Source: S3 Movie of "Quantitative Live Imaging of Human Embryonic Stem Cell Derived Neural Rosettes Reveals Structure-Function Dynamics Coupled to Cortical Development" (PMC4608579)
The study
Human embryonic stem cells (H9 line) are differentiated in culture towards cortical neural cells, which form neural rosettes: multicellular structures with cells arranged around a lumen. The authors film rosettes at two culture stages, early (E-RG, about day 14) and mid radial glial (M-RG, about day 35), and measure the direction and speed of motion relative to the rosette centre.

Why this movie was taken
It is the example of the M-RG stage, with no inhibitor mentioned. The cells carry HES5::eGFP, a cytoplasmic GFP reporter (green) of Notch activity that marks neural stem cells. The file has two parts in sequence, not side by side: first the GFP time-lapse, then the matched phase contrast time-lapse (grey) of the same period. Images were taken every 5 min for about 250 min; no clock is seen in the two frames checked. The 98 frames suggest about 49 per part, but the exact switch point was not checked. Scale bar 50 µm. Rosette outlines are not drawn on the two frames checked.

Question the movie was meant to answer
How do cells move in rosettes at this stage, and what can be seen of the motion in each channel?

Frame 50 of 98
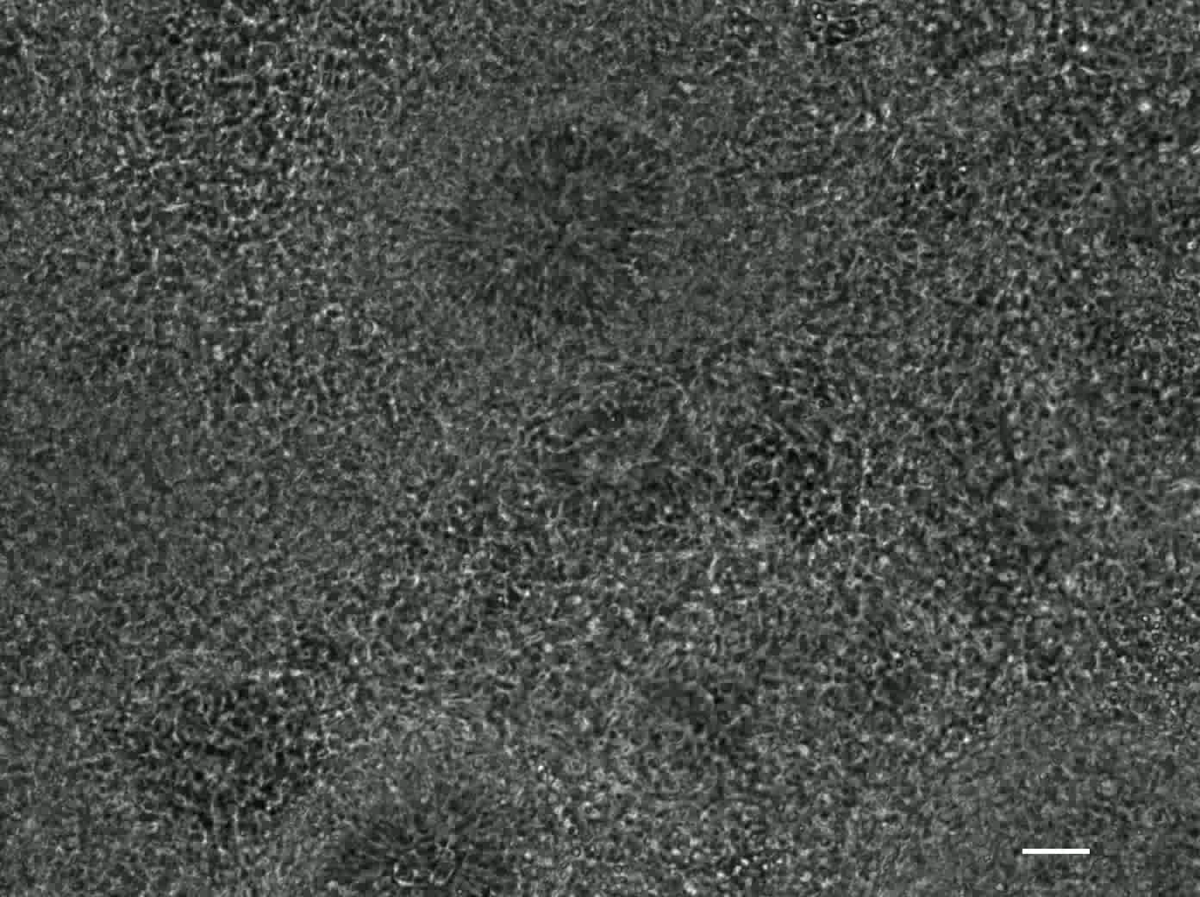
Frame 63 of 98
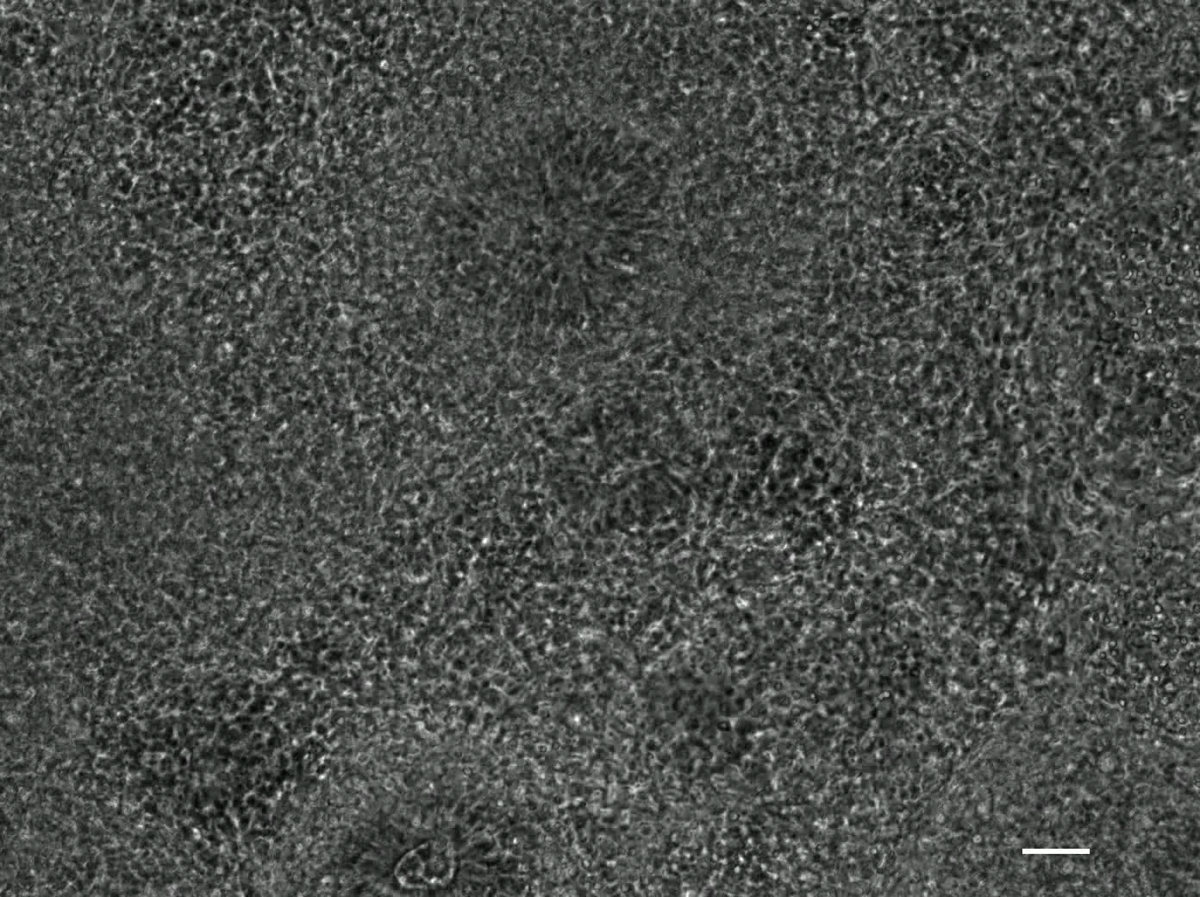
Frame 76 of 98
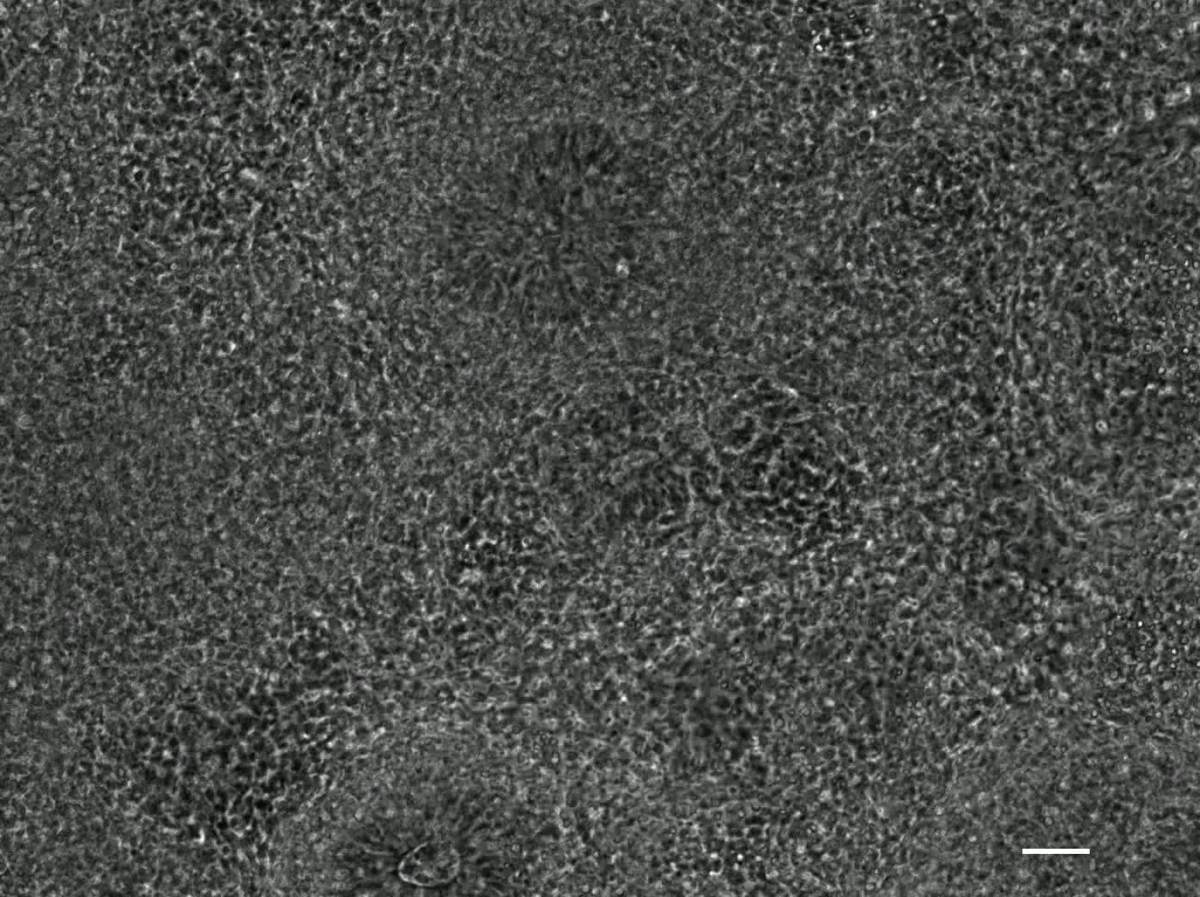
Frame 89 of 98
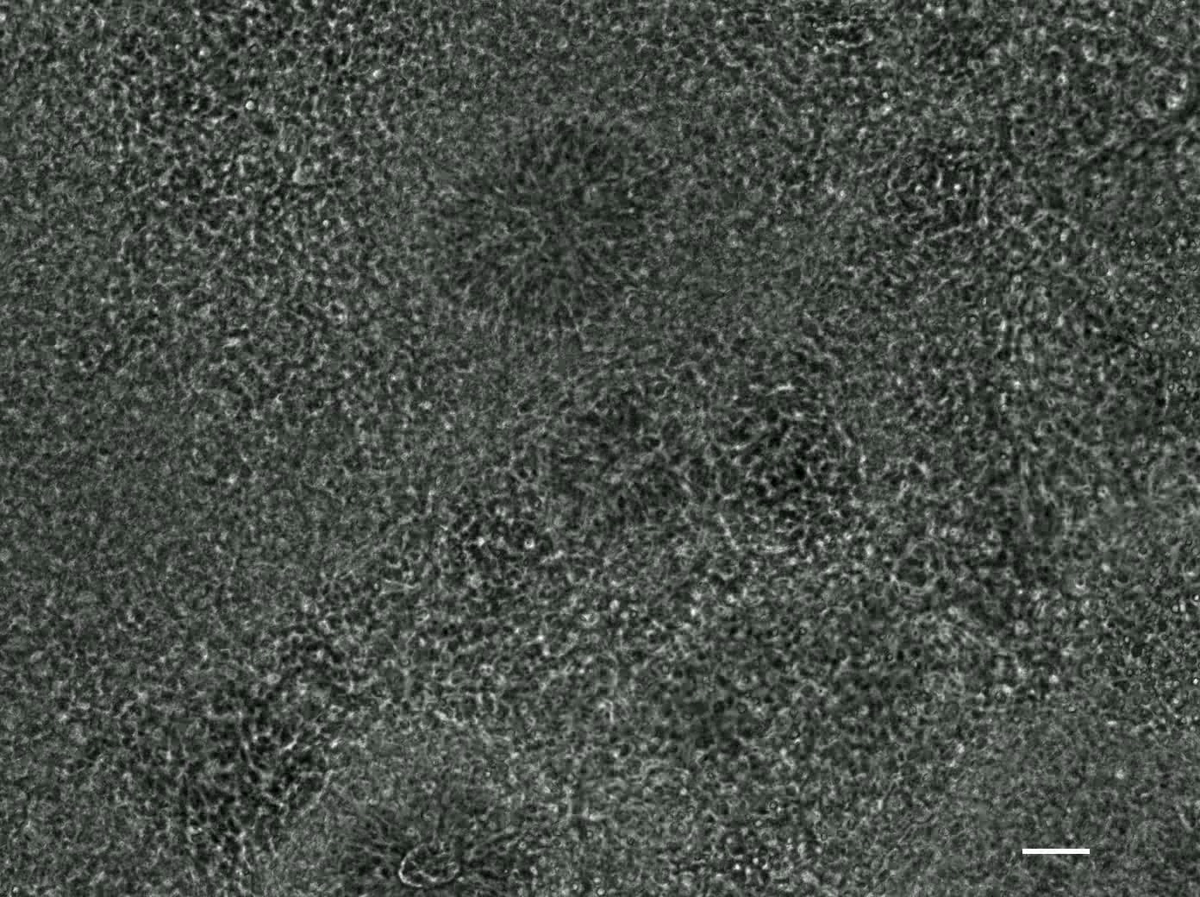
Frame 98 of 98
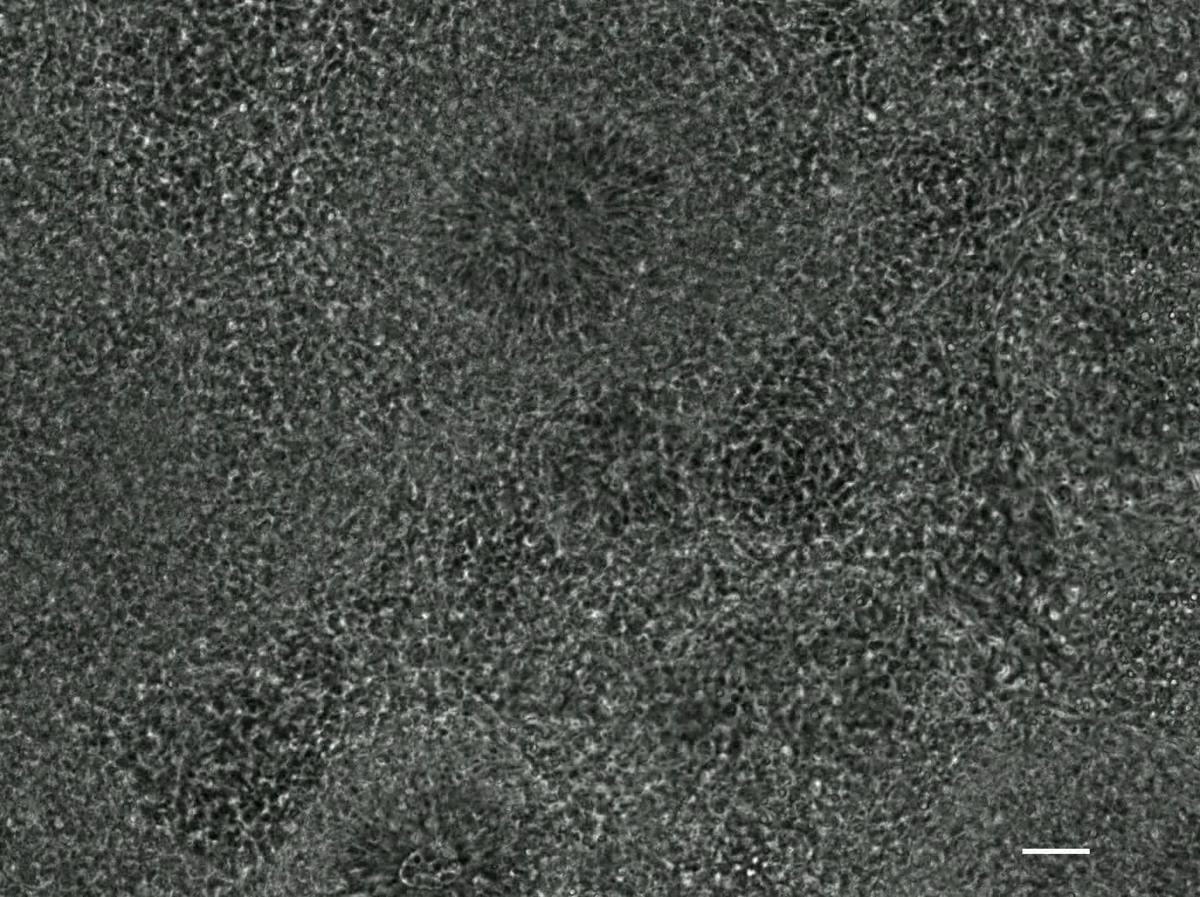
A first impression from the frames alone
A rosette with an open lumen in tissue with no detectable HES5 reporter. Frames: phase shows radial cells around a bright-edged lumen that lasts the whole record, in an area black in GFP. The rosette with the clearest open lumen is the one without reporter; the reporter-positive rosette has only a tiny centre. Knowledge: HES5-negative progenitors exist at this stage in this line (PMC4383005), so negativity alone is expected; a whole negative rosette is less so. Inference: another Notch target, a silenced transgene, or a non-cortical epithelium such as choroid plexus-like tissue.

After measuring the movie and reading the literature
A neural rosette that lacks the stem-cell reporter
In one culture of human neural rosettes, one rosette with a clear central cavity sits in a patch of tissue with no visible stem-cell reporter, and why it is dark was not tested.

Not tested, and not testable from this movie: why the rosette is dark. That needs a constitutive marker, HES5 RNA, fate stains and unclipped GFP.

What is seen is one rosette in one movie. At the lower edge of the field a bright rim encloses a cavity in every phase frame looked at, 50 to 98. Cells around it are radial: the texture score is 0.20-0.34 in 7 of 7 frames, while fifty random centres never exceeded 0.10. Beyond 100 px it is no longer radial (-0.15). In the matched GFP frames the lumen reads zero and the wall 0.15 of 255, apart from specks, against about 182 in the bright rosette.

Evidence for radial motion in the wall is mixed. A first test did not find it (44.1°, chance about 45°), although it found it in the reporter-positive rosette. A finer test on the upper half put the dark rosette below all sixty random centres in 2 of 4 rings (37.5° and 39.6°), at the edge of the null range in the outermost ring, and at chance beside the lumen. The rings overlap and the finer test was chosen afterwards, so I treat motion as suggestive only.

Why dark? The authors expect reporter to remain beside the lumen at this stage; here luminal cells are dark too, in a patch whose border is abrupt on two sides and graded on the upper one. Rosettes were cut out and replated as clusters, so a silenced or lost BAC reporter in one lineage is the simplest reading (about 40%). A truly HES5-low epithelium is possible (about 30%); HES5-negative progenitors are documented in this line, but Notch loss breaks down mouse rosettes. Weak GFP below a clipped display remains possible (about 22%): this floor is exactly zero, others about 23-65.

None of 18 hand-picked positions in five other movies sits at the GFP floor, and none of those movies is from the mid stage. Open lumens occur in rosettes above the floor in S1 and S5, so lumen and missing reporter are not linked.

The paper prints this field in Fig S1A with the dark rosette visible but not outlined; the passages read do not discuss it. The nearest opened paper, PMC4383005, already reports declining HES5 with persisting SOX2. What is left is one whole reporter-negative rosette of unknown cause, and a caution that reporter-dark areas need not be rosette-free.

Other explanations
1. Real HES5-low neuroepithelium (regional or non-cortical, or using another Notch target), about 30%. FOR: HES5- progenitors exist, and sorted HES5- cells kept AP2A, a neural crest fate. AGAINST: Notch loss disrupts mouse ES rosettes. Untested here.
2. Weak GFP hidden by display clipping, or reduced by focus or depth, about 22%. FOR: the floor here is exactly 0, while other movies have floors of about 23-65. AGAINST: about 180 levels of contrast with the GFP+ rosette; published Fig S1A is also black there, with unknown scaling.
3. A cyst, fold or choroid-like vesicle without radial progenitors, about 7%. FOR: no radial motion next to the lumen (20-45 px), non-radial texture beyond 100 px, negative first motion test. AGAINST: radial texture at 35-100 px in 7 of 7 frames, and motion in 2 of 4 rings.
4. Misregistration of GFP and phase, about 1%. AGAINST: the GFP+ rosette overlaps in both channels and the dark patch is far larger than any offset.
5. A link between reporter loss and a wide lumen: not supported. Rosettes above the GFP floor in S1 and S5 have open lumens too; those in S5 are under blebbistatin.

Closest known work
Nearest, opened in passages: PMC4383005, same line and group. Same: HES5 falls with time while SOX1, SOX2 and NESTIN persist; HES5- progenitors exist, hold most TBR2 at M-RG, and sorted HES5- cells keep AP2A. Differs: M-RG HES5 is said to be confined mainly to lumens and distal zones. Left as new: one example of a whole rosette, luminal cells included, with no displayed reporter.
PMC4608579 (source, opened in passages): same field; the dark rosette is pictured, not described in what I read.
PMC3651093 (opened in passages): Notch is needed to keep mouse ES rosettes; does not test HES5-negative rosettes.
PMC2731117 and PMC2192751: tried, not in the open collection. The BAC line paper (Placantonakis 2008, cited) was not read.
PMC7593581: not opened, abstract only; rosettes with lumens form stochastically.

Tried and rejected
An automatic search for radial centres in the other movies gave far too many false peaks, including empty dish in S2, and was dropped; rosettes were then picked by hand, so that sample is subjective and a few picks are not clear rosettes. The first motion test missed the dark rosette; it was then re-measured on the upper half with all pairs and four rings, a choice made after seeing the first result. A second dark rosette near (620-720, 680-700) was considered; the control centre at (620, 680) scored 0.03. A link between reporter loss and lumen size was rejected.

